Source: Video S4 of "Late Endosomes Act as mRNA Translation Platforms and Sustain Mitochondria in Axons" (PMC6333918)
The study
The authors culture eye explants from Xenopus laevis embryos and film the axons that retinal ganglion cells send out, to test how RNA granules, endosomes and local protein synthesis are related in axons.

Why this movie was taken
It is a live three-colour recording of a small stretch of axon, made to look at three components together. Red is Cy3-RNA: endogenous RNAs labelled by injecting Cy3-UTP into early blastomeres. Green is GFP-Rab7a, a marker of late endosomes, expressed from injected RNA (wild-type form). Blue is mitochondria (a MitoTracker dye; the exact dye used for this movie is not certain). Overlapping colours mix on screen. No drug or mutant is mentioned for this movie. Single panel, spinning-disk confocal; the printed clock runs from 0.00 to 61.15 s, with about 26 distinct frames, so roughly 2.4 s apart. Scale bar 1 µm. The white arrowhead is added by the authors to mark an object to follow.

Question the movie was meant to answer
How are RNA granules, late endosomes and mitochondria positioned relative to one another in the axon, and does this change over about a minute?

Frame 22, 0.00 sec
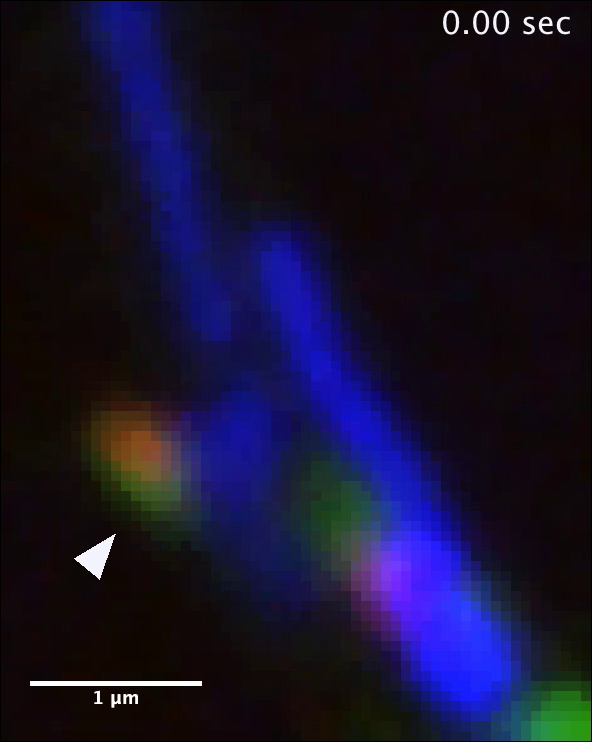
This short stretch of retinal ganglion cell axon lies far from its nucleus, so it depends on supplies carried along microtubules and on proteins made locally from delivered mRNAs. RNAs travel in such axons as protein-bound granules. Rab7a marks late endosomes, which motors carry toward lysosomal degradation, while mitochondria supply ATP but need a continual supply of nuclear-encoded proteins. The experiment asks whether RNA granules keep company with late endosomes and mitochondria, as might be expected if endosomes carry RNA or hold it where mitochondria need new protein. Cy3-UTP enters RNA generally, so a granule's signal does not identify its message or show translation.

At the start, the arrowheaded RNA granule largely overlaps a Rab7a endosome, the two centres only 0.1–0.15 µm apart, as if the granule sits on one side of the vesicle. This pair borders a fainter mitochondrial profile. A second granule lies against the flank of a mitochondrion about 3 µm long, between two Rab7a endosomes: one about 0.3 µm away beside the mitochondrion, and a weaker one over its swollen region. A much brighter endosome sits at that mitochondrion's end. All three components are therefore already close together, but light microscopy cannot establish membrane contact at this scale, and crowding in a thin axon could place them together by chance. Whether they stay or move together will be more telling.

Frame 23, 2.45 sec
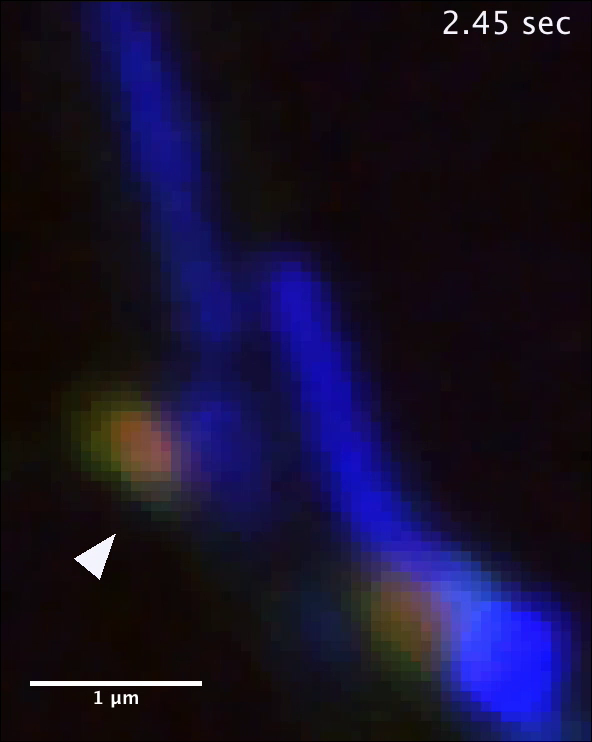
The long mitochondrion slides about 0.2 µm along the axon, and the RNA granule on its flank moves a similar distance the same way. The neighbouring mitochondrion and the arrowheaded granule barely shift, so this is local movement rather than drift of the whole axon. Moving together favours a physical link or a shared push, though one step cannot tell these apart. The two Rab7a endosomes on either side of this granule now form one broad signal that covers it and part of the swollen mitochondrion. The simplest reading is that the outlying endosome closed in by about half a micrometre while the one over the mitochondrion hardly moved. The much brighter endosome at the mitochondrion's end has almost gone, having left the field or the focal plane.

At the arrowhead, the RNA stays beside the faint mitochondrial profile, and its Rab7a signal shifts slightly to the other side of it. The endosome may be jiggling or rolling around a tethered granule. If the colours were captured in sequence, a moving vesicle could appear displaced, so the offset alone does not show separation.

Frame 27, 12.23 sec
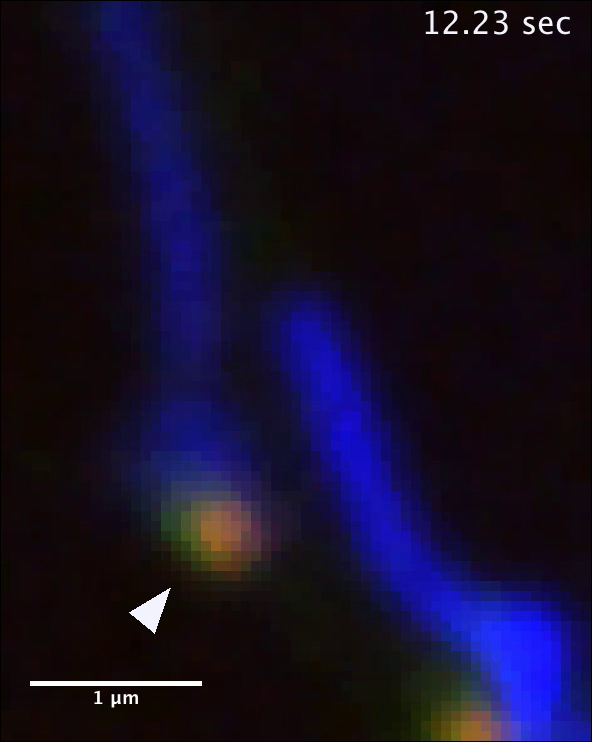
The two RNA granules keep Rab7a endosomes while changing position against the mitochondria, so the RNA–endosome pairing looks more persistent than either granule's hold on one mitochondrial site. At the arrowhead, the pair first jiggles in place, then moves about half a micrometre between 7.34 and 12.23 s, from the flank of the faint mitochondrial profile to its tip. The RNA makes most of its move by 9.78 s while Rab7a barely moves, and Rab7a catches up by 12.23 s, when they largely overlap again. If RNA is exposed after Rab7a in each cycle, a jump between exposures would look just like this; a granule attached to a tumbling vesicle could also do it.

The second granule and its Rab7a creep about 0.8 µm along their mitochondrion, whose near end shifts only about 0.3 µm. The broad Rab7a signal narrows into one rounded spot centred almost on the RNA by 9.78 s, so the two endosomes have stacked together, fused or lost one member. The unequal movement weakens my earlier suggestion of a shared push or fixed mitochondrial link. The pair averages under 0.1 µm/s, slower than typical sustained motor runs, so brief pulls against tethers or crowding are plausible. The faint profile now looks continuous with the neighbouring mitochondrion and is probably its end.

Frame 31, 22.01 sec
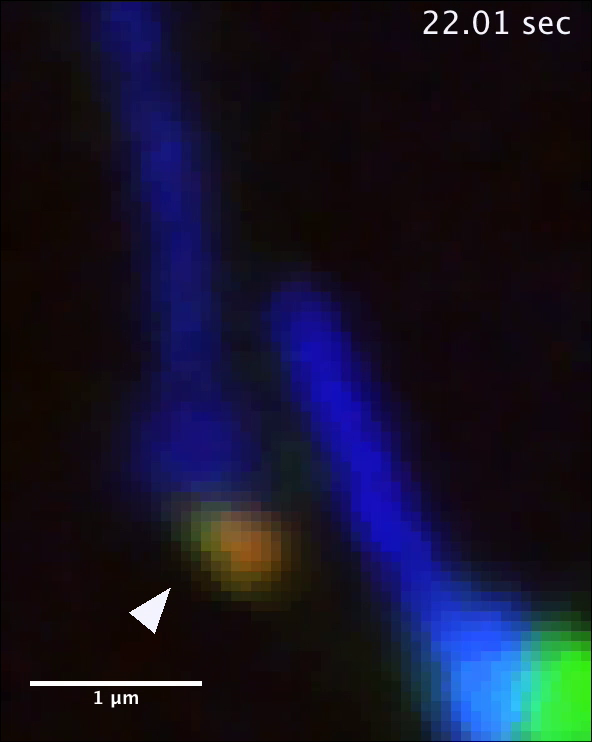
The arrowheaded RNA granule and its Rab7a endosome have settled at the tip of the faint mitochondrion, drifting only about 0.15 µm in ten seconds after their earlier half-micrometre step. Rab7a stays on the mitochondrial side, with RNA on the far side, but the centres are only 0.05–0.1 µm apart. That steady offset makes continuous tumbling less likely here, yet it is so small that a fixed registration error could produce it as easily as a granule held on one face of a paused vesicle. The pause could reflect tethering to the mitochondrion or simply an idle motor.

The second RNA–endosome pair leaves view after 12.23 s, so its partnership can no longer be followed. A much brighter Rab7a endosome then arrives beside the other mitochondrion's swollen region, overlapping it most around 19.57 s before the two signals separate more clearly. It may be the bright vesicle seen at the start. Its visible part carries no obvious RNA granule, so endosomes can approach mitochondria without a detectable granule. The mitochondrion itself only wobbles and straightens slightly.

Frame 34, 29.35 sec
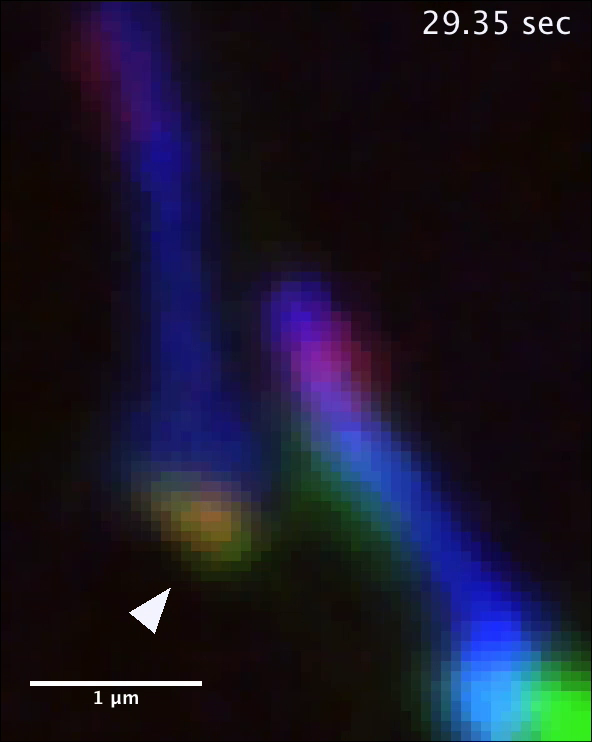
A second RNA granule now makes what looks like a motor-driven run, with a Rab7a endosome travelling in step. Both appear beside the long mitochondrion's swollen region at 26.91 s, and by 29.35 s each has advanced about 1.5 µm towards its other end. Roughly 0.6 µm/s suits microtubule transport, as axonal β-actin mRNA granules average 0.5–0.8 µm/s depending on direction [PMC6139529], and far outpaces the earlier creeping pair, which may have returned. The mitochondrion barely moves, so it is a track-side neighbour here, not the carrier.

RNA leads Rab7a by 0.6–0.7 µm at both times, but at this speed a one-second gap between colour captures would produce that lead, so the two could be joined. The bright endosome largely stays behind, so it is probably a separate vesicle.

The arrowheaded pair shifts only about 0.25 µm and remains at its mitochondrial tip, with Rab7a now centred on the RNA, weakening my one-face reading. A dimmer, elongated RNA signal appears along that faint mitochondrion without detectable Rab7a, so some granules may travel unpaired. If RNA is captured later, though, a pair just entering the field would show its RNA first.

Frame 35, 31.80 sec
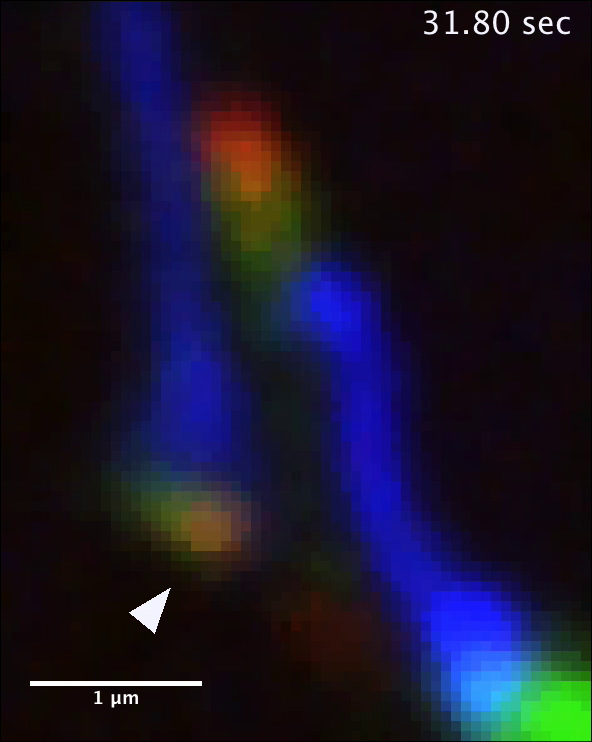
The moving RNA granule and its Rab7a endosome keep running past the long mitochondrion's end and now lie beside the fainter one. RNA advances another 1.3 µm or so, about 0.55 µm/s, and Rab7a about 1.6 µm, so this two-interval run strengthens the case for microtubule motors. The long mitochondrion only flexes, with its tip shifting about 0.2 µm, so the pair can pass a mitochondrion without stopping or taking it along.

Rab7a still trails, but the gap between centres has narrowed from about 0.6 to 0.35 µm and the signals now overlap. That favours a joined pair. If capture timing contributes to the gap, slowing between exposures could also narrow it.

The RNA seen on the faint mitochondrion has gone from there, so I cannot exclude an identity swap, though the matching Rab7a advance favours one continuing pair. The arrowheaded pair stays parked, with Rab7a now mainly on one side. A weak RNA signal appears near the long mitochondrion, with only a trace of Rab7a nearby.

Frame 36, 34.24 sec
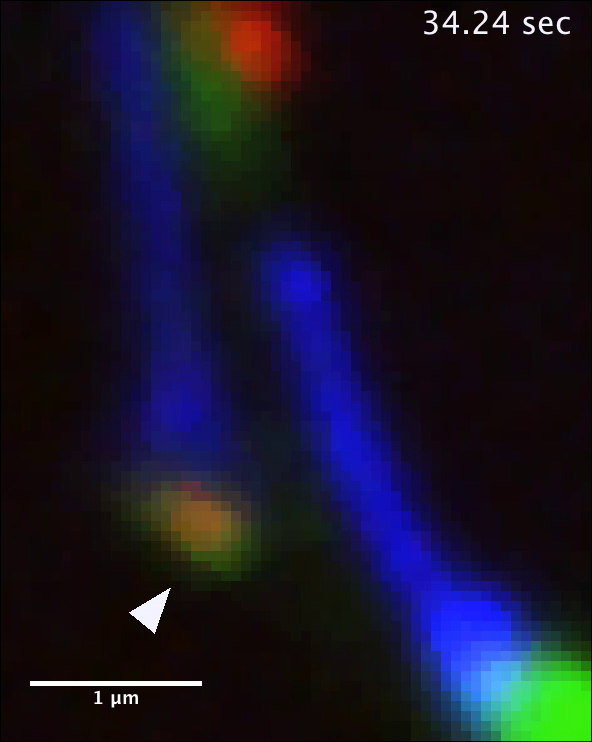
The travelling RNA granule and its Rab7a endosome slow together, consistent with a shared carrier easing off its run. The RNA advances only about 0.6 µm, or roughly 0.25 µm/s, and Rab7a about 0.8 µm, each about half its previous step. Rab7a now lies alongside, between the RNA and the faint mitochondrion. Much of the remaining offset is sideways, so a capture delay during forward motion is a poorer explanation for all of it, and a granule on the vesicle's side is plausible. The pair is reaching the field edge, so its full outline and exact step are uncertain. The motor could be meeting an obstacle, pausing between exposures or changing tracks.

The long mitochondrion straightens, its near end swinging about 0.2 µm while its swollen region, still beside the bright endosome, stays put. The passing pair might have tugged it, but ordinary flexing would suffice.

The arrowheaded pair remains parked by its mitochondrial tip, with Rab7a again centred on the RNA. The weak RNA signal has left its place, and one of similar strength now sits about 1 µm away, where the swollen region meets the bright endosome. It may be the same granule arriving at about 0.4 µm/s, though one step cannot prove it.

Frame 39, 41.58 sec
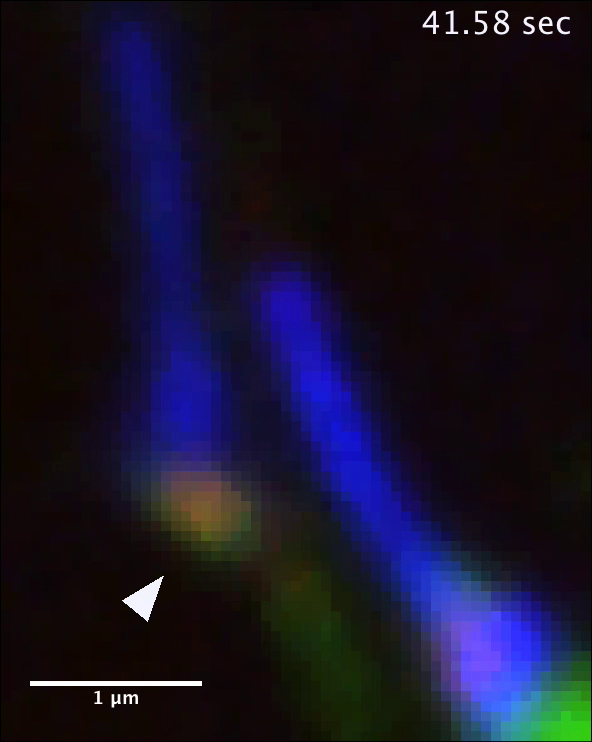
The travelling RNA granule and its Rab7a endosome apparently turn round together, so the slowing at 34.24 s was probably the start of a reversal. RNA returns about 1.5 µm by 36.69 s and 1.9 µm more by 39.14 s, at roughly 0.6–0.8 µm/s, with Rab7a following. A late endosome switching between kinesin and dynein could do this while carrying RNA, though identity is inferred across these large steps.

RNA leads in both directions, by about 0.9–1.1 µm on the return, when Rab7a is also stretched along its path at 39.14 s. RNA capture about a second later than Rab7a fits most of the outward run, turn and return, and explains them more simply than a granule fixed to one side. By 41.58 s, RNA slows to about 0.2 µm/s over the long mitochondrion's swollen region while Rab7a comes on another 1.2 µm or so, shrinking the gap to roughly 0.2–0.4 µm and further supporting a joined pair. Crowding there, near the bright endosome, or tethering could slow it.

The arrowheaded pair jiggles but stays parked. Another dim, elongated Rab7a structure appears nearby, with a faint RNA signal at the end nearer the parked pair.

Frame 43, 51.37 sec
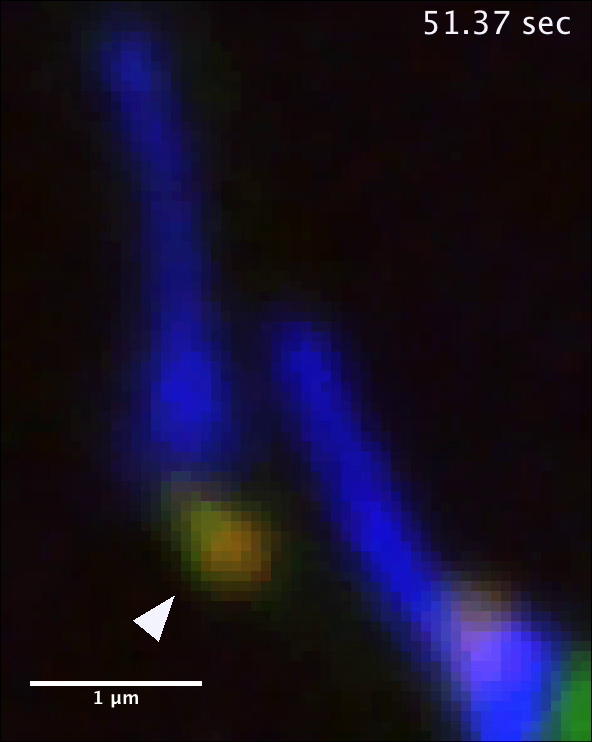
A dim, elongated Rab7a endosome makes its own run past the parked pair, covering about 1.5 µm by 44.03 s and another 1.2 µm by 46.47 s, roughly 0.5–0.65 µm/s, then leaves the field by 51.37 s. That speed suits a microtubule motor. A faint RNA signal goes with it at every step to the field edge, leading by about 0.4 µm and then 0.25 µm, so it probably carries a small granule; the lead again fits later RNA capture.

The formerly travelling RNA stays at the long mitochondrion's swollen region for ten seconds, so the slowing has become a pause. A Rab7a signal as strong as the runner's stays on or beside it, most distinctly at 51.37 s, after the bright endosome has largely withdrawn. The whole pair has therefore probably parked. The mitochondrion's near end retreats about 0.3 µm, mostly in the last step, while the RNA barely moves, arguing against rigid attachment.

The arrowheaded pair shifts about 0.3 µm away from its mitochondrial tip without separating. Rab7a again lies slightly to the mitochondrial side, with RNA beyond it. The pair therefore seems more firmly joined than either partner is to the mitochondrion, perhaps through a slack tether.

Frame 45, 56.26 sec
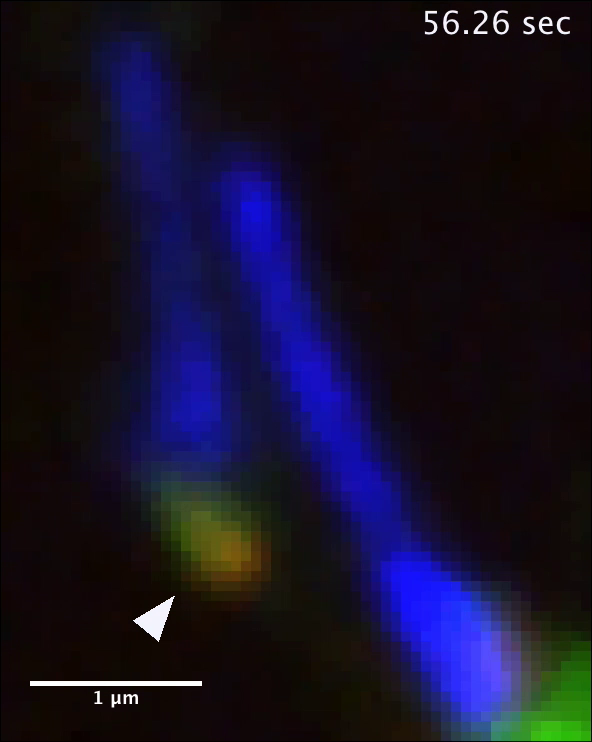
The long mitochondrion makes its own run, its leading tip sliding about 1 µm alongside the fainter mitochondrion between 53.81 and 56.26 s after barely moving in the previous interval. About 0.4 µm/s suits microtubule motors recruited to its outer membrane, and it is far larger than the earlier flexing. Its swollen region also advances, but only about 0.4 µm, so the organelle is probably stretching as well as moving.

The paused RNA does not ride along. It first drifts about 0.35 µm the opposite way, with Rab7a just behind it, then nearly holds its place, still overlapping Rab7a, while the mitochondrion slides past. This strengthens the case against rigid attachment to the mitochondrion and for the RNA–endosome pairing, though nearby Rab7a blurs into the bright endosome. That bright endosome now lies by the mitochondrion's trailing end.

A weak, elongated RNA signal also appears along the faint mitochondrion at 53.81 s without detectable Rab7a and is gone by 56.26 s, a second brief visitor of this kind.

The arrowheaded pair ignores this traffic. It stays parked, with elongated Rab7a reaching toward the faint mitochondrial tip and RNA on the far side, so its anchorage is probably independent of the moving mitochondrion.

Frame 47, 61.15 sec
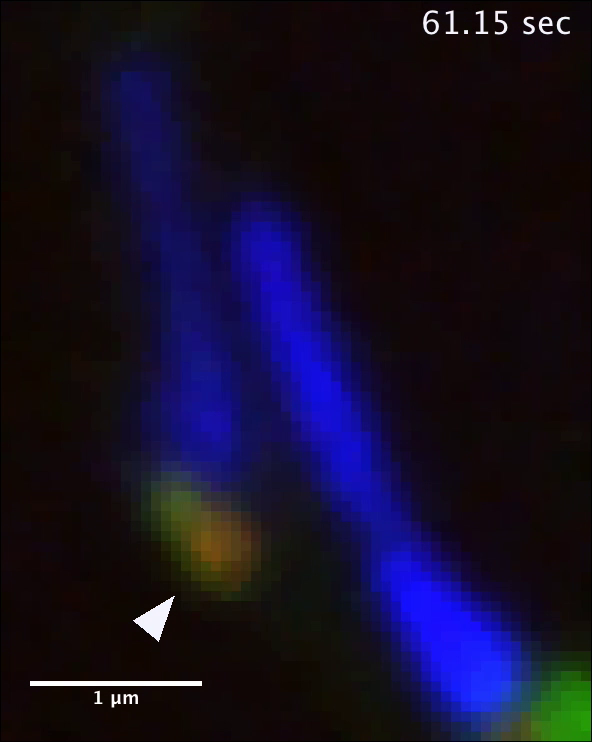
The long mitochondrion gives back part of its advance. Its leading tip retracts about 0.3 µm over two intervals, mostly in the last, while its swollen region stays nearly in place. That supports my earlier guess that stretching contributed to the run, with the tip now recoiling as motor pull eases, although a reverse pull is possible. The fainter mitochondrion slips 0.1–0.15 µm the same way, toward the arrowheaded pair.

The RNA that overlapped the swollen region moves about 0.35 µm past the mitochondrion's trailing end by 58.70 s, probably the same granule since its strength is unchanged. It now lies at the field edge against the bright Rab7a endosome and fades from view there by 61.15 s. Its own Rab7a can no longer be told apart from that endosome, so the pair may simply be drifting out of the field; a switch to another endosome cannot be shown.

The arrowheaded RNA ends the minute still overlapping Rab7a, which remains on the mitochondrial side. Here, RNA–endosome pairing outlasts particular mitochondrial positions: some pairs park beside mitochondria while others pass. The movie cannot show whether parked RNA is translated.

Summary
Retinal ganglion cell axons receive RNA by transport and can translate some of it locally. In this stretch, at least one RNA granule stays with a Rab7a late endosome through a minute of movement and pausing. The arrowheaded pair begins on a faint mitochondrion's flank (0.00 s), moves about half a micrometre to its tip (7–12 s, RNA appearing to go first), then stays near there to 61.15 s, jiggling with centres never more than about 0.2 µm apart. Another RNA–Rab7a pair runs past the long mitochondrion at about 0.6 µm/s (26.91–31.80 s), slows, apparently reverses by 36.69 s, and then pauses beside that mitochondrion's swollen region with Rab7a still alongside. A fainter pair makes a run of its own (41.58–48.92 s). These speeds suit microtubule motors, probably with opposing motors engaged in turn. The mitochondria mostly flex, until the long one's tip advances about 1 µm (53.81–56.26 s) and partly recoils. The paused pair does not ride along, so nearness to a mitochondrion does not mean rigid attachment to it.

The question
Partly answered. RNA granules usually lie on or beside Rab7a endosomes, often next to mitochondria, and the mitochondrial positions change more than the RNA–endosome pairing. The arrowheaded pair moves from flank (0.00 s) to tip and remains close there (22.01, 31.80, 51.37, 61.15 s). Its Rab7a often lies slightly nearer the mitochondrion, with RNA beyond, but this arrangement varies. The other pair passes mitochondria (31.80 s) and later parks over one (51.37 s). Brief RNA signals along the faint mitochondrion (29.35, 53.81 s) show no Rab7a, and the bright endosome mostly shows no distinct granule, so pairing may not be universal. RNA leads Rab7a in both directions of travel, as expected if RNA is captured about a second later, so gaps during runs do not show separation. With one field, few granules and blurred contacts, the movie cannot establish membrane contact, chance-corrected association or translation.

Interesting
1. An RNA–Rab7a pair apparently reverses (31.80–36.69 s). One endosome could carry RNA both ways using kinesin and dynein, or both could ride a shared carrier. Confidence is moderate, because identity is inferred across large steps. Faster, simultaneous imaging with acute motor inhibition would test it.

2. The parked pair often places Rab7a between RNA and the mitochondrial tip (22.01, 51.37, 61.15 s). The endosome might bridge them through a slack tether. Confidence is low, since the offset is mostly under 0.15 µm, close to the image's pixel size, the order varies (29.35, 34.24 s) and registration error is possible. Registered super-resolution or correlative electron microscopy, plus disruption of candidate tethers, would test it; nascent-peptide imaging would show whether this RNA is translated.

3. A bright Rab7a endosome lingers by the long mitochondrion for much of the movie, mostly without a distinct RNA granule, while dimmer endosomes carry clear ones. Late endosomes may differ in RNA load. RNA reaches its side twice (34.24, 58.70 s), but at the crowded field edge no transfer can be shown. Confidence is low. Photoconverting single endosomes while tracking RNA in a wider field would test it.

